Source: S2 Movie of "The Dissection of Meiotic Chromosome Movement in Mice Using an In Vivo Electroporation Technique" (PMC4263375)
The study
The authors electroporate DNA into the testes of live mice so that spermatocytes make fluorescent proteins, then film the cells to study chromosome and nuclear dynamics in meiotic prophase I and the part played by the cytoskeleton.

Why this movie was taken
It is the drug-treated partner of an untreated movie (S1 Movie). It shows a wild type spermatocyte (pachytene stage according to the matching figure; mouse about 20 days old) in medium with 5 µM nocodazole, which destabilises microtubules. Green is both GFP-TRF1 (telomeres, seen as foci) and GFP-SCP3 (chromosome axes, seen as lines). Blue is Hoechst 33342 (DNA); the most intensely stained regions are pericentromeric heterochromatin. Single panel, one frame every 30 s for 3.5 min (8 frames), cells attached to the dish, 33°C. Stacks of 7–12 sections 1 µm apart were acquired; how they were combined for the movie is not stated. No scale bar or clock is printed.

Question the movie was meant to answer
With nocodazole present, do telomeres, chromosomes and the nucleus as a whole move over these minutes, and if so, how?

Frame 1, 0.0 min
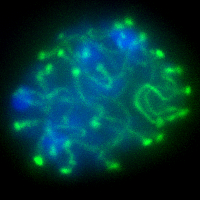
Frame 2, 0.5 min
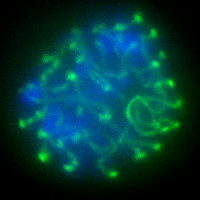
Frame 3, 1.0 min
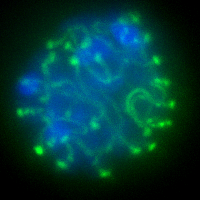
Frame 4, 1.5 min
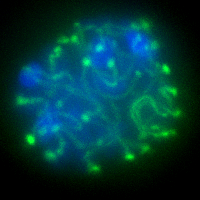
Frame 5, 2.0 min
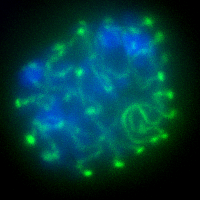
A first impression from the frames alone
The nucleus alternates between two recurring tilts in nocodazole. Seen: similar interior arrangements recur at 0.5, 2.0 and 2.5 min and again at 1.0, 1.5, 3.0 and 3.5 min, with changes within one 30 s step and pauses of about one interval. Inference: return to nearly the same arrangement suggests a restoring force, such as elastic tethering, fluctuating actomyosin or a swaying attached cell, rather than free diffusion or steady rotation. Sampling is too coarse to call it periodic, and residual microtubules are not excluded.

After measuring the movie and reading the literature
Drug-treated sperm-precursor nucleus rocks back and forth
In one mouse sperm-precursor cell treated with a microtubule-dissolving drug, the nucleus still tips back and forth by roughly 10 degrees while slowly turning one way; the cause was not tested in this cell, but contraction of the actin network is the likeliest.

The tests that would have shown a restoring force did not do so. In this cell, tilt is only marginally more confined than a random walk (P=0.07), the whole rotation is not (P=0.41), and a random walk splits into two groups equally well. The driver could not be tested here, because there is no actin, myosin or membrane marker.

What is seen is narrower. In untreated spermatocytes, microtubule forces reshuffle telomeres and spin the nucleus. In this nocodazole-treated cell the axes keep a recognisable arrangement for 3.5 min, whereas frames of the untreated cell S1 soon cease to match. Yet the nucleus moves. Eighteen landmarks fit a 3D rigid rotation with 2.0 px residual, against 3.8 px for flat motion. Two of two upper interior telomeres and three of three lower ones move in opposite directions while the rim moves less, as expected for a roll seen through two opposite faces.

The reader's grouping, frames 2, 5 and 6 against the rest, is the best split once in-plane motion is removed. But the nucleus also turns about 19 degrees in plane, mostly one way, so group members are not the same pose: frames 1 and 8 differ more than frames 1 and 2. There are two local returns, 1 to 3 around 2, and 4 to 8 around 5 and 6. Frame 7 is intermediate.

Other movies give limited support. In one further nocodazole cell, S10, an angle between heterochromatin blocks reverses at 5 of 5 opportunities (P=0.03, chosen after viewing); roll was not tested there. One nocodazole plus cytochalasin D cell, S12, is nearly still apart from translation, but poor health of that cell is not excluded. Cytochalasin D alone leaves large movement, as the paper says.

The source paper already reports the phenomenon in other terms: nuclear outlines oscillate in nocodazole and are quieted by cytochalasin D, five cells each (Fig 6). I do not claim that its measure is wrong, since its values suggest that images may have been aligned. Nocodazole also makes non-adherent cultured cells contract through RhoA (PMC2705188), a sufficient ordinary driver.

I conclude that the roll is real in this one cell, the two recurring poses are overstated, and actin-dependent contraction is the likeliest cause (60%), by inference. Sway of the whole attached cell remains open. What is left as new is the geometry: part of the known oscillation is a roll.

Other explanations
1. Whole attached cell swaying on its Cell-Tak contact, actin-driven or fluid-driven, about 20%. For: translation and in-plane drift accompany the roll, and no marker separates nucleus from cell. Against pure stage motion or passive flow: the S12 cell shows translation (silhouette XOR 0.135, falling to 0.032 after alignment) but little else. Not excluded.

2. Unrestrained random rotation that happens to revisit, about 12% as the sole account here. For: grouping ratio at the random-walk median, full-pose P=0.41. Against: strict alternation in S10, P=0.03, post hoc. This concerns pattern and is compatible with actin drive.

3. Residual microtubule or dynein drive, about 5%. For: drug completeness not shown; the 19 degree one-way drift could be leftover rotation. Against: axes keep their arrangement, unlike S1.

4. Focus change or partial projection as the cause of motion, about 3%. For: some telomeres dim in f2, f5 and f6. Against: opposite-face displacements in opposite directions.

5. Shape deformation rather than rigid roll: a contributor. For: 2 px remains after the 3D fit, and silhouette XOR left after in-plane alignment is 0.052 here and 0.089 in S10, above 0.031 in S12. Against deformation alone: 3D rigid motion halves the 2D residual.

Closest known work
Nearest, opened: PMC4263375 (source). Same cell and drug; reports actin-dependent nuclear oscillation persisting in nocodazole. Differs: described as shape change, with no two-sided roll or recurrence. What is left as new is the geometry only: in 1 cell, opposite faces of the nucleus move oppositely, so part of the movement is a roll.

PMC2705188 (passages opened): non-adherent DT40 and detached NIH3T3 cells contract vigorously in nocodazole via RhoA and actomyosin. Same drug and a plausible driver; not meiotic, and nuclear orientation is not followed in the passages read. It cites Pletjushkina 2001 and Paluch 2005 (cortical and shape oscillations), which I did not open.

PMC6096571 (passages opened): live mouse meiocytes, clockwise and counterclockwise rotation, spermatocyte 'wiggling'; cites back-and-forth oscillation as commonest in maize. Differs: no nocodazole passage found.

Abstracts only: PMC3972233 (oscillating nuclei or cells in glioma lines), PMC8656277 (yeast meiosis, actin and envelope deformation), PMC4275901 (myosin II force fluctuations in suspended fibroblasts).

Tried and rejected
A first registration script failed on an unsupported argument and was replaced. Plain image correlation shows the two groups only weakly: f1 correlates no better with f3 (0.37) or f7 (0.33) than with f2 or f5 (0.33), and f6 correlates about as well with f7 (0.58) and f4 (0.52) as with f5 (0.60). The low-intensity green halo as a cell outline is limited by the crop. The two-state reading was weakened by the random-walk null.

The idea that displacement inflates the paper's XOR measure was considered and is not claimed: Fig 6C gives roughly 0.05 for nocodazole + cytochalasin D, below my unaligned 0.135 for S12 and nearer my aligned 0.032, so the authors may have aligned their images. S1 XOR depends on threshold (0.19 or 0.43, on green) and was not used. Landmarks were not tracked in S1, S4, S11 or S12, and only 5 were followed in S10. P values are uncorrected for multiple tests.

